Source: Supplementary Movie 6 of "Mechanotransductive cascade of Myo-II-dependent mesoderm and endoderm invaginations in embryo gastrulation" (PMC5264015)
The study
The authors load living Drosophila embryos with liposomes containing magnetic nanoparticles, place them near tiny magnets to apply controlled forces to the tissue, and study how cell shape and myosin II respond.

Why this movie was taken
It is the magnetically stimulated condition, to compare with unstimulated wild-type and snail-RNAi embryos. The embryo was injected with RNAi against snail, a gene expressed in the mesoderm. Green is Spider-GFP (Gilgamesh), marking cell membranes; red is Myo-II-mCherry, the myosin light chain. Blue is probably the fluorescent magnetic liposomes (described in the text, not in this caption). The view should be the ventral mesoderm surface, by spinning-disc microscopy. The magnetic field in these experiments is pulsed 60 s on, 60 s off. The movie lasts 720 s in 100 frames, about 7 s apart if evenly spaced; no clock or scale bar is visible. The dark horizontal band in the first frame is not explained. The operator often had to re-centre the image in such recordings, so jumps may not be biological.

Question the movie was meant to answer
Do cell shape and myosin II distribution change in the mesoderm of a snail-RNAi embryo under pulsed magnetic force, and if so when and where?

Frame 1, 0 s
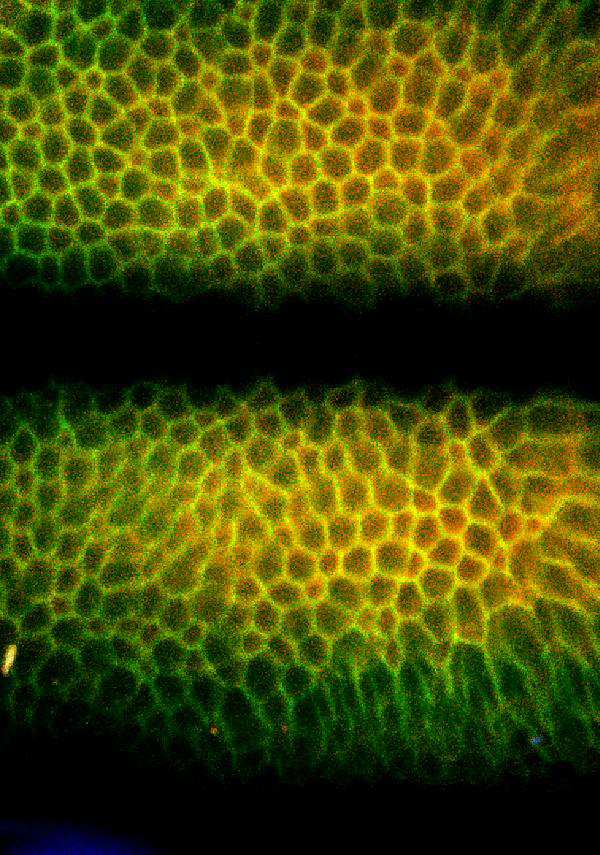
This is the early Drosophila embryo's epithelium, a single sheet of tall cells whose outer, apical ends face us, probably on the ventral side where the mesoderm should fold inward. From other work, Twist, through secreted Fog and Rho signalling, helps sustain apical myosin II, while snail mutants lose even the pulses of myosin (PMC7054018). The experiment asks whether rhythmic magnetic pulling can supply that missing mechanical input and bring back myosin accumulation and constriction.

At the start, the cells show no coordinated constriction: Spider-GFP outlines mostly open polygons, with small profiles scattered among larger ones, much as in the study's unstimulated snail-RNAi embryo. Myosin II follows the membranes around darker cell interiors, without compact mid-apical clusters. Surface specks are nearly out of focus, so this is probably a cut somewhat below the apices, and small profiles need not be constricted apices. Long profiles along the outer lower margin probably come from slicing cells obliquely where the sheet curves away.

The dark band is probably not a furrow but the shadow of a row of micro-magnets: another stimulated movie of this study shows such a row as dark discs lying over the midline. The mesodermal midline is then hidden here. The intense patch beyond the tissue may be liposomes.

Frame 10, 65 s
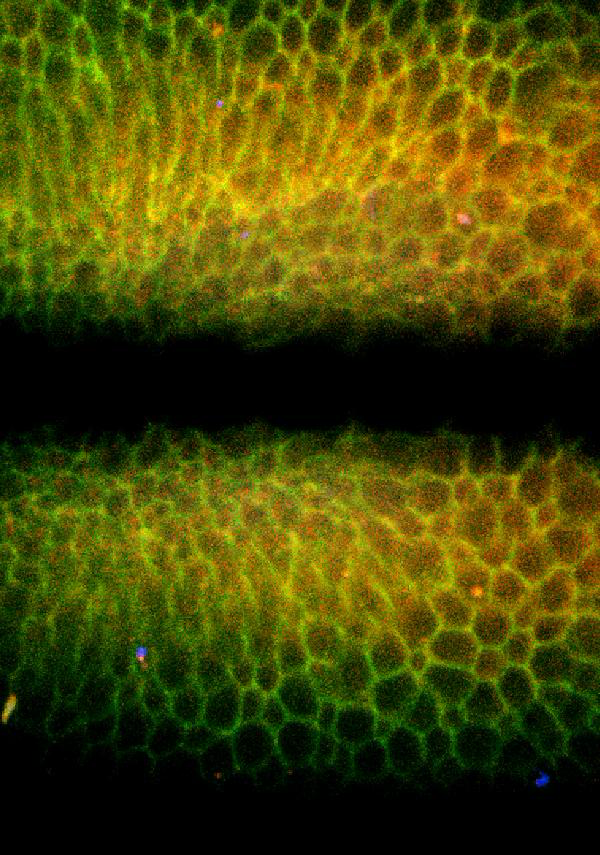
The sheet slides as a whole along the hidden midline, with little sign that its cells are contracting on their own. Both flanks move toward the end where long, narrow cells fan out on the upper flank, mostly by one to three cell diameters in 65 s, while specks at the surface drift only with the magnet shadow. This could be early axis elongation pulling on the mesoderm, or the embryo shifting inside its shell. In the last 20 s the flanks also begin to approach each other.

The fanned upper cells appear within 15 s and stay long, so they are probably really stretched across the midline. By contrast, the outer lower cells look open, drawn out near 29 to 36 s, then open again in step with the surface specks dimming and returning. They are being sliced at different depths, so this is not reversible strain and says nothing about the magnetic pulses.

Myosin II becomes hazier in the shallower plane and overlaps the Spider-GFP outlines, with no lasting mid-apical clusters on the visible flanks. The midline, where rescue would be expected, is under the magnets, so its myosin cannot be judged.

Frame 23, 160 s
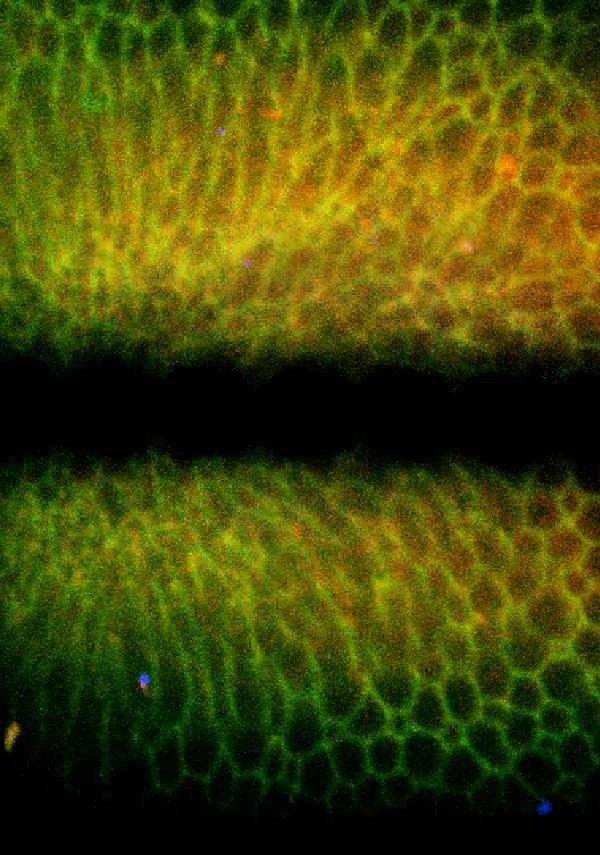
The two flanks now close steadily on the hidden midline, at roughly 0.9 cell diameters per minute, while both keep sliding lengthwise toward the fanned end at about one cell diameter per minute. Cells drawn together like this are probably being pulled by tissue that contracts or sinks under the magnets. The fanned upper cells stay drawn out across the band. On the lower flank, many open or small polygons give way to long, slanted profiles, most clearly between 95 and 116 s, and these remain to 160 s. Cells toward the opposite end and outer margins stay largely polygonal.

This interval exceeds 60 s, so at the stated timing the field should have switched at least once. The closing never reverses, which fits lasting tissue flow better than strain that recoils with each pulse. The outlines blur from about 109 s, which may exaggerate the elongation, but it had begun while they were still sharp.

Myosin II on the flanks remains diffuse or along membranes, without medial clusters: no visible rescue outside the shadow, and the midline itself cannot be judged.

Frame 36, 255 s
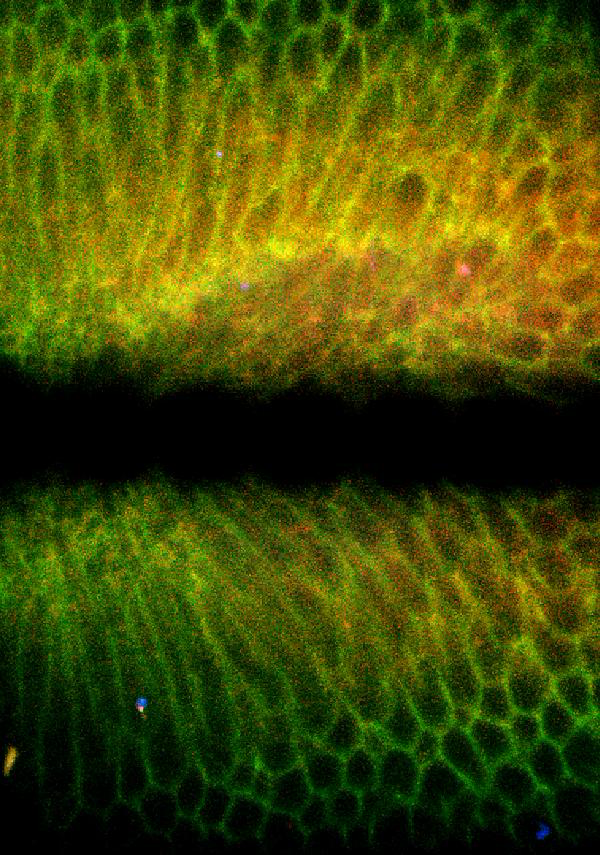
Cells on both flanks look pulled toward the midline under the magnets, as neighbours are when tissue between them contracts or sinks; in normal embryos the constricting mesoderm stretches its lateral cells in this way (PMC11081494). The flanks keep closing at about 0.9 cell diameters per minute and still slide lengthwise together. Membranes come back into sharp focus by 189 to 225 s and the long profiles remain, so their elongation is not merely blur. It spreads on the lower flank, leaving polygons mainly at the outer margin and opposite end. One large upper-flank cell slides steadily toward the band and narrows, moving farther than the uniformly drifting specks.

On the upper flank, a dense seam sharpens where long cells meet hazier, smaller ones, then extends toward the opposite end; this is probably crowding or an early crease. Myosin II brightens there with Spider-GFP, so stacked membranes could explain it, and I see no clear medial clusters.

The two-sided stretch fits mesodermal pulling, which snail loss should abolish. It could therefore be a rescued response, but incomplete knockdown would look the same.

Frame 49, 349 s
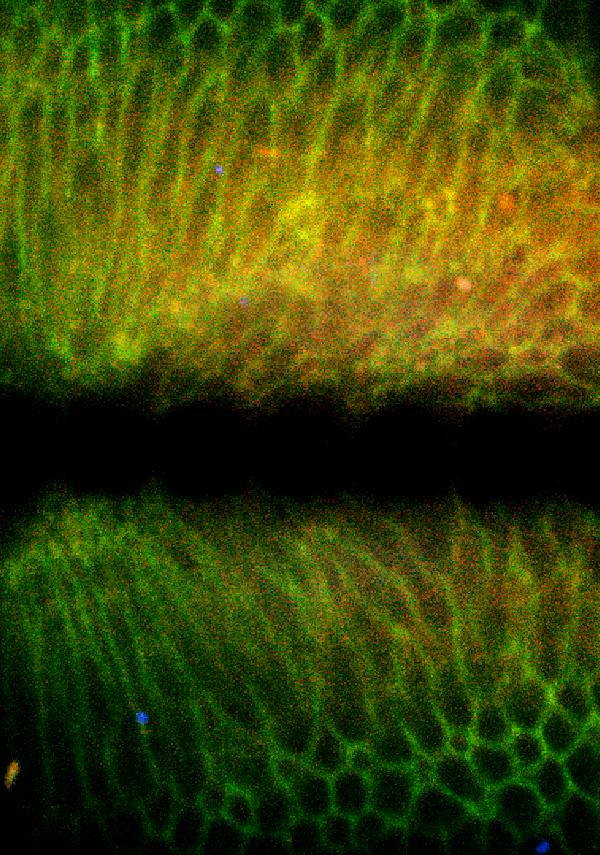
The flanks keep closing on the hidden midline without recoil, now slowing from about 0.9 to 0.6 cell diameters per minute, and the stretch reaches cells it had spared. Upper-flank polygons toward the opposite end become slanted, drawn-out profiles, as do lower-flank cells there beside the band. At the fanned end, long lower-flank cells converge on a crowded patch of small profiles. Both flanks slide lengthwise toward that end at similar speeds, faster there than at the opposite end, so the tissue is being stretched along the midline as well as drawn toward it.

The upper-flank seam loosens from about 284 s, leaving a separate bright patch on its former line. My early-crease reading therefore weakens; transient crowding or a change in focal depth fits better. The band keeps its width, as a magnet shadow should, so the closing shows only in the cells.

Myosin II remains hazy and membrane-associated. Its isolated compact spots drift with the liposome-like specks, so they are probably not medial clusters, and rescue is still not evident on the visible flanks.

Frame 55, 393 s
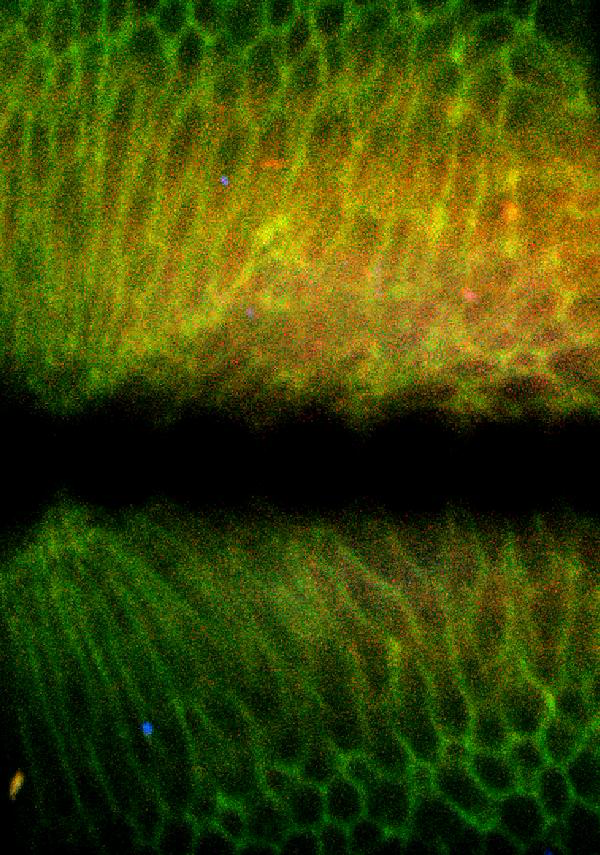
The cells keep converging on the midline beneath the magnets, without recoil but more slowly, at about half a cell diameter per minute. At the fanned end of the lower flank, the crowded patch where the long cells meet moves toward the band against the general drift of the specks, drawing their membranes into a tighter fan. At the opposite end, a few more polygons beside the stretched zone become slightly drawn out. The lengthwise slide also continues, clearly faster at the fanned end. This gradual flow fits sustained pulling or sinking of the hidden tissue better than a quick response to a single magnetic pulse, though the field phase remains unknown.

On the upper flank, the dense seam re-forms from about 371 s as an oblique line joining the bright patch to the edge of the shadow, so I discounted a boundary or shallow crease too readily. Spider-GFP and myosin II brighten together there, and the patch slides lengthwise with the surrounding cells, consistent with crowded or overlapping membranes. Without separate medial myosin clusters, there is still no clear rescue on the flanks.

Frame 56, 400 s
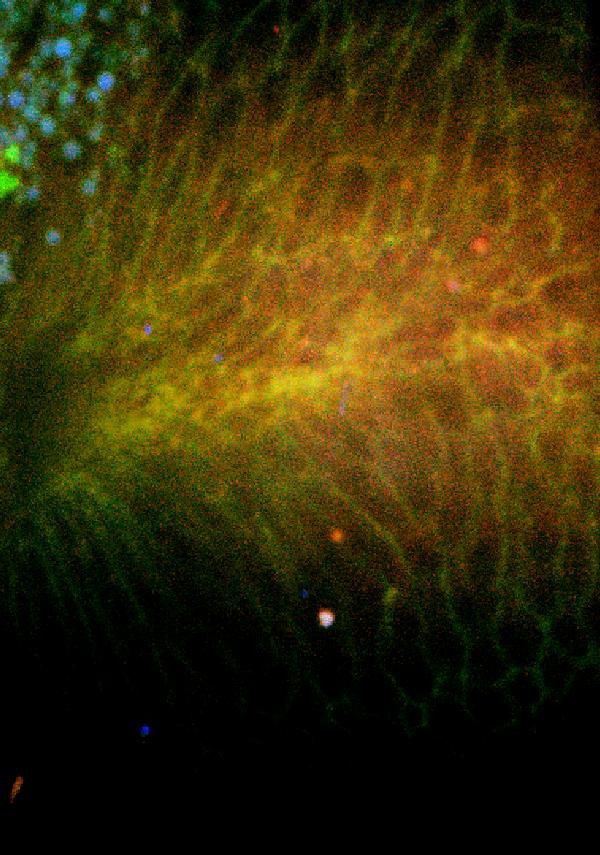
The mesodermal midline comes into view: the long cells of both flanks fan out from a dense central line of crowded small profiles, much as neighbours would if drawn toward a contracting or sinking strip. The change takes one 7 s step because the micro-magnets have probably been moved away, taking their shadow with them, as happens in another stimulated movie of this study. The tissue did not close a gap; it was hidden.

Both flanks also jump together in the same direction by one to two cell diameters while specks at the surface stay nearly in place, so the embryo probably shifted as the magnets were removed. The flanks gain at most about half a cell diameter on each other in this step, so nearly all the convergence was already there, built up under the magnets. Outer polygons dim, through a changed focus or display level.

Myosin II and Spider-GFP are bright together along the line, so overlapping membranes could explain it. Because the line was hidden before, I cannot tell when myosin rose there or whether the magnet caused it, and I see no separate medial clusters. The newly visible round bodies are probably liposomes or yolk granules.

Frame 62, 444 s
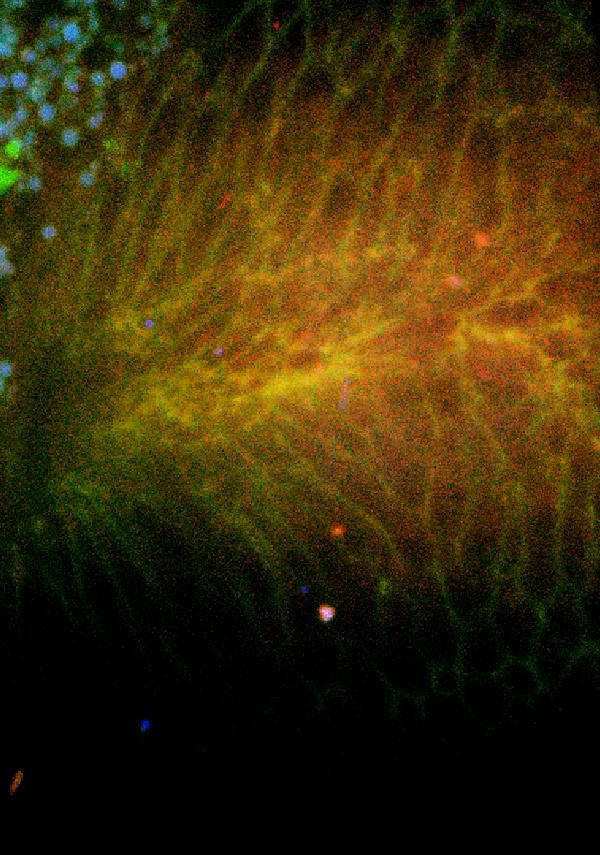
The sheet stays drawn toward its crowded central line and the flanks still close, at about 0.6 cell diameters per minute. The micro-magnets' shadow is gone, so local magnetic pulling has probably ended. Motion that goes on without it points to force generated in the tissue itself, or to slow relaxation after the stimulus.

Along the line, the broad haze of small profiles resolves into a narrower oblique ridge, and the rounder upper-flank outlines beside it give way to slanted, narrow ones. Cells of both flanks and of the line itself slip toward the dark end of the tissue by up to half a cell diameter, while the nearby specks do not and cells at the opposite end hardly move. The midline is therefore lengthening as its flanks close. Outer lower cells remain polygonal; their outlines fade and return with focus, which also limits how far I trust the sharpened ridge.

Myosin II and Spider-GFP remain bright together on the ridge, with diffuse myosin II beside it. Without separate medial clusters, crowded membranes remain as plausible as recruitment. No recoil is obvious after the magnets' departure.

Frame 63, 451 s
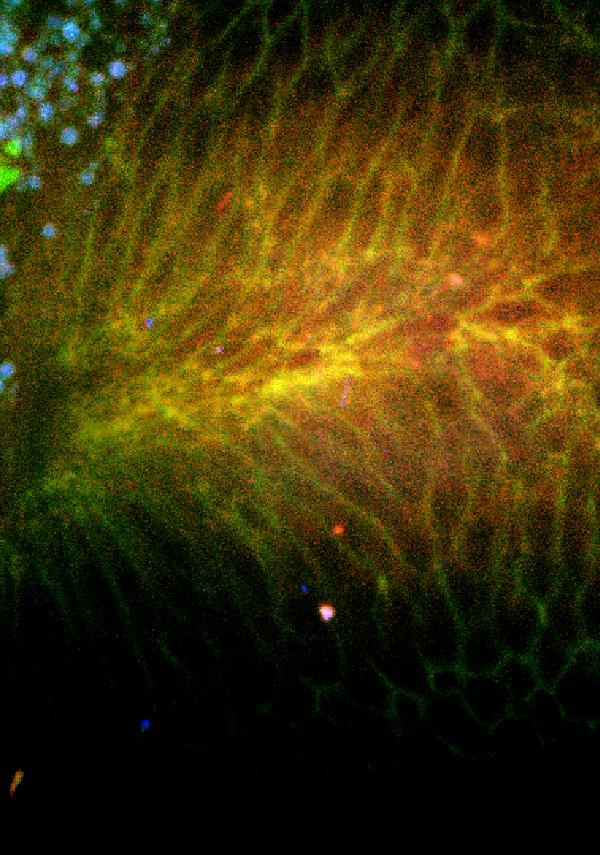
The sheet stays stretched toward its crowded central line, with no clear new contraction or recoil over this 7 s step. Membranes sharpen on both flanks and the outer lower polygons reappear, yet most long cells and the nearby specks keep their places, so focus or signal has recovered more than the cells have changed shape.

The oblique ridge holds its position and resolves into a dense strip beside small, narrow profiles lying along the line. This supports real crowding there, though its apparent tightening in my last note could partly reflect focus. Toward the dark end, the line reaches slightly farther and the lower-flank fan meets it more clearly; that could continue the earlier slippage, but one step cannot separate it from refocusing.

Myosin II brightens along the ridge together with Spider-GFP, while membranes elsewhere also gain contrast, so this is not evidence of recruitment. I still see no distinct medial clusters.

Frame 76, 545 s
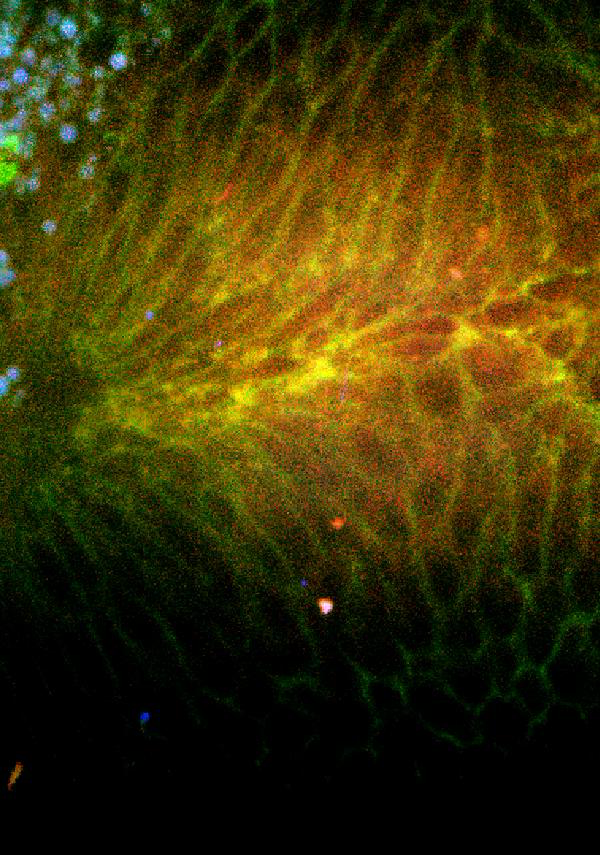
Both flanks keep converging on the crowded central line, and the movement is one-way but losing speed, from about half to a fifth of a cell diameter per minute. Over 94 s, upper-flank membrane junctions move toward the line while the nearby specks drift slightly away from it; lower-flank polygons approach from the other side faster than the specks. Near the dark end, both flanks and the line slide toward it by about one cell diameter, while the line's opposite end stays fixed, so the midline is stretched along its length. A patch of small outlines among the long upper cells is drawn out and partly merges into the fan, and some outer lower polygons open wider, as passively stretched neighbours would.

The magnets no longer shadow this tissue, yet the convergence neither stops abruptly nor recoils. Sustained pulling or sinking at the line, perhaps helped by axis elongation, probably explains this better than strain that follows each pulse.

The ridge breaks into bright nodes between narrow, lens-shaped profiles, with larger open profiles beside it. Myosin II brightens with Spider-GFP at these nodes, so membrane crowding remains possible and medial recruitment unproven.

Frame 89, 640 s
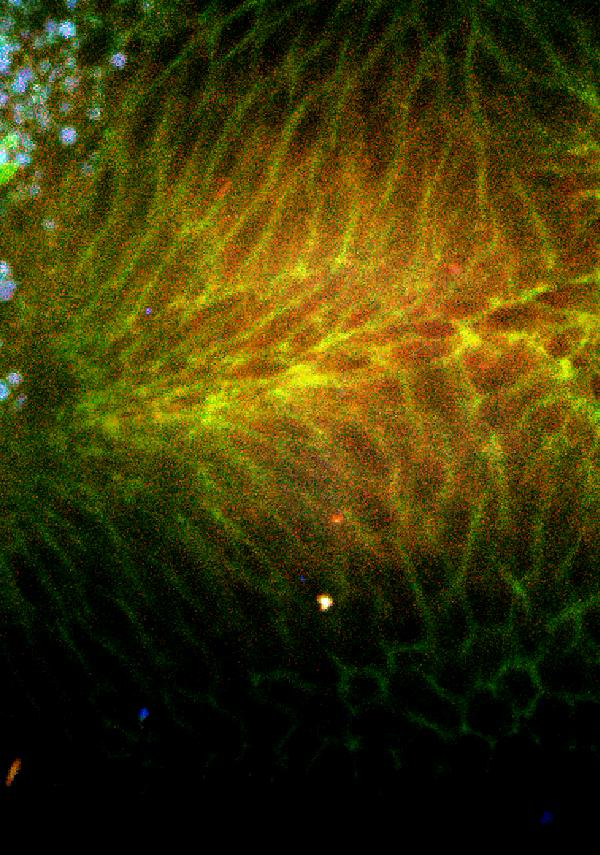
Convergence has almost stopped, while the midline tissue goes on being stretched along its length, more slowly than before. The two bright nodes nearer the dark end slide toward it by about half a cell diameter and slightly toward the lower flank, while the nodes at the opposite end stay nearly fixed and the specks hardly drift. The spacing between these groups widens, and small profiles along the line narrow into streaks. Upper-flank cells sweep into steeper slants, and outer lower polygons shift the same way.

So tissue probably flows along the line toward a sinking or contracting region near the dark end, although axis elongation could also do this: in normal embryos the invaginating posterior endoderm pulls the germband lengthwise (PMC11081494). The flow along the line outlasting the pull across it suggests two separate forces. With the magnets gone from view, neither is likely to be a direct magnetic pull, and neither has reversed.

Myosin II stays brightest where Spider-GFP is bright, and diffuse elsewhere. With no distinct medial clusters, crowded membranes remain an alternative to magnetic rescue of myosin recruitment.

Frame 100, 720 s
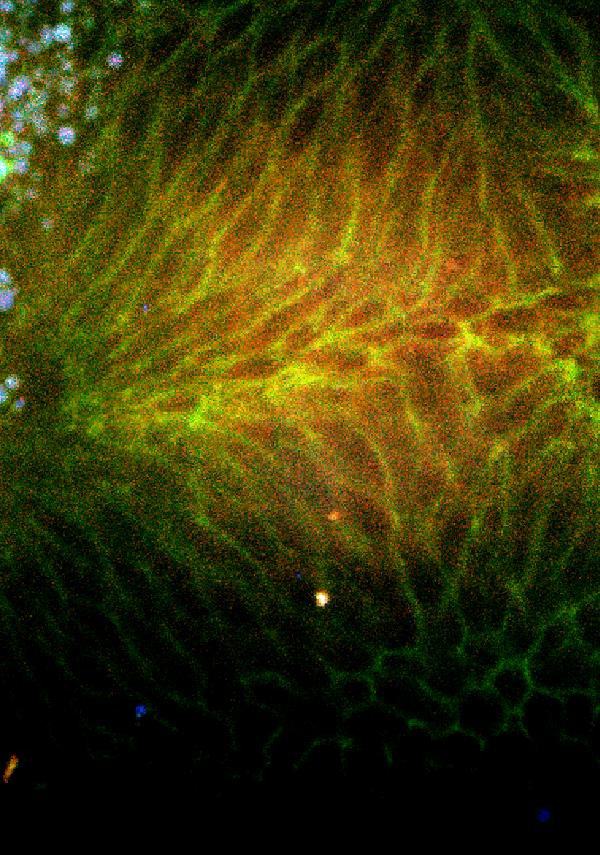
The system is coming to rest: the flanks no longer close and even part very slightly, by about a fifth of a cell diameter, though a small focus change could do the same. The midline still stretches along its length, but at about half its previous pace. The two nodes nearer the dark end slide a little further toward it, more than the specks drift, while the nodes at the opposite end barely move. Lower-flank membranes beside the line are drawn into curved arcs that lean toward the dark end, as passive cells would be if dragged by their moving neighbours.

The cells keep their long shapes as the pull fades, so the deformation is largely retained over this interval. Fading contraction at the line with continued axis elongation fits best; incomplete snail knockdown could also have contributed to the convergence.

The node nearest the dark end brightens more in Spider-GFP than in myosin II, favouring membrane crowding there, and myosin II along the line fades relative to the flanks. Small profiles beside the ridge stay open, without medial myosin clusters. This movie thus ends with strongly stretched, converged cells but no clear myosin rescue, and alone cannot credit the magnet.

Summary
In normal mesoderm, Twist/Fog/Rho signalling and Snail-dependent myosin pulses build a medial-apical myosin II meshwork that constricts cells and folds the sheet. This movie tests whether magnetic force can replace the pulses missing after snail knockdown. Until 393 s the dark band is probably the shadow of a row of micro-magnets, which hides the mesodermal midline. At 0 s both flanks are mostly open polygons, cut somewhat below the surface. To 65 s the sheet slides lengthwise, and the coming and going of long profiles at its outer margin is a change of optical plane. From about 65 s both flanks close on the hidden midline at close to 0.9 cell diameters per minute, slowing after about 290 s, and their cells become long. At 400 s the shadow disappears, probably as the magnets are moved, revealing a crowded line rich in both markers. Closing continues, fades after 545 s and has stopped by 640 to 720 s, while the line keeps stretching lengthwise at a falling pace. The flank cells probably respond passively to pulling or sinking at the midline, but the source of that force is unseen.

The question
Partly. Cell shape changes: elongation toward the midline is present at the fanned end from 15 s, spreads over the lower flank between 95 and 160 s, is clear on both flanks at 255 s and is retained to 720 s. In the study's unstimulated snail-RNAi movie the cells stay open polygons with little convergence, so this is a real difference from that embryo. Myosin II is brightest along the crowded line once it can be seen (from 400 s), but Spider-GFP is concentrated there at least as strongly, and myosin on the line later fades relative to the flanks. I see no clear medial clusters, which are obvious in the study's wild-type movie, although the haze here could hide weak ones. Whether myosin rose at the midline during stimulation is invisible, because the magnets covered it. The convergence is steady, with no visible recoil between pulses, and outlasts the magnets' shadow, which fits rescued mesodermal contraction. Completed invagination is not shown, incomplete knockdown remains possible, and one embryo cannot credit the magnet.

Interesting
First, the flanks go on closing for over two minutes after the magnets' shadow has gone. This could be contraction that the stimulus started and the tissue now sustains, contraction left by incomplete knockdown, or slow relaxation. I am fairly sure of the motion, unsure of its cause; removing the magnets after one pulse, and comparing embryos without liposomes, would help.

Second, both flanks slide lengthwise from the start, and the midline stretches as tissue near the dark end moves while the opposite end stays fixed. This outlasts the convergence, so the two probably have different causes: early axis elongation or a local sink for the first, mesodermal pull for the second. Confidence is moderate; tracking cells in three dimensions and cutting the line by laser would test it.

Third, midline profiles beside the ridge stay open while their neighbours are crowded into bright nodes. Uneven constriction along the line or folding of the membranes could explain this. Confidence is low; a cross-section with apical and medial myosin measured separately would distinguish them.

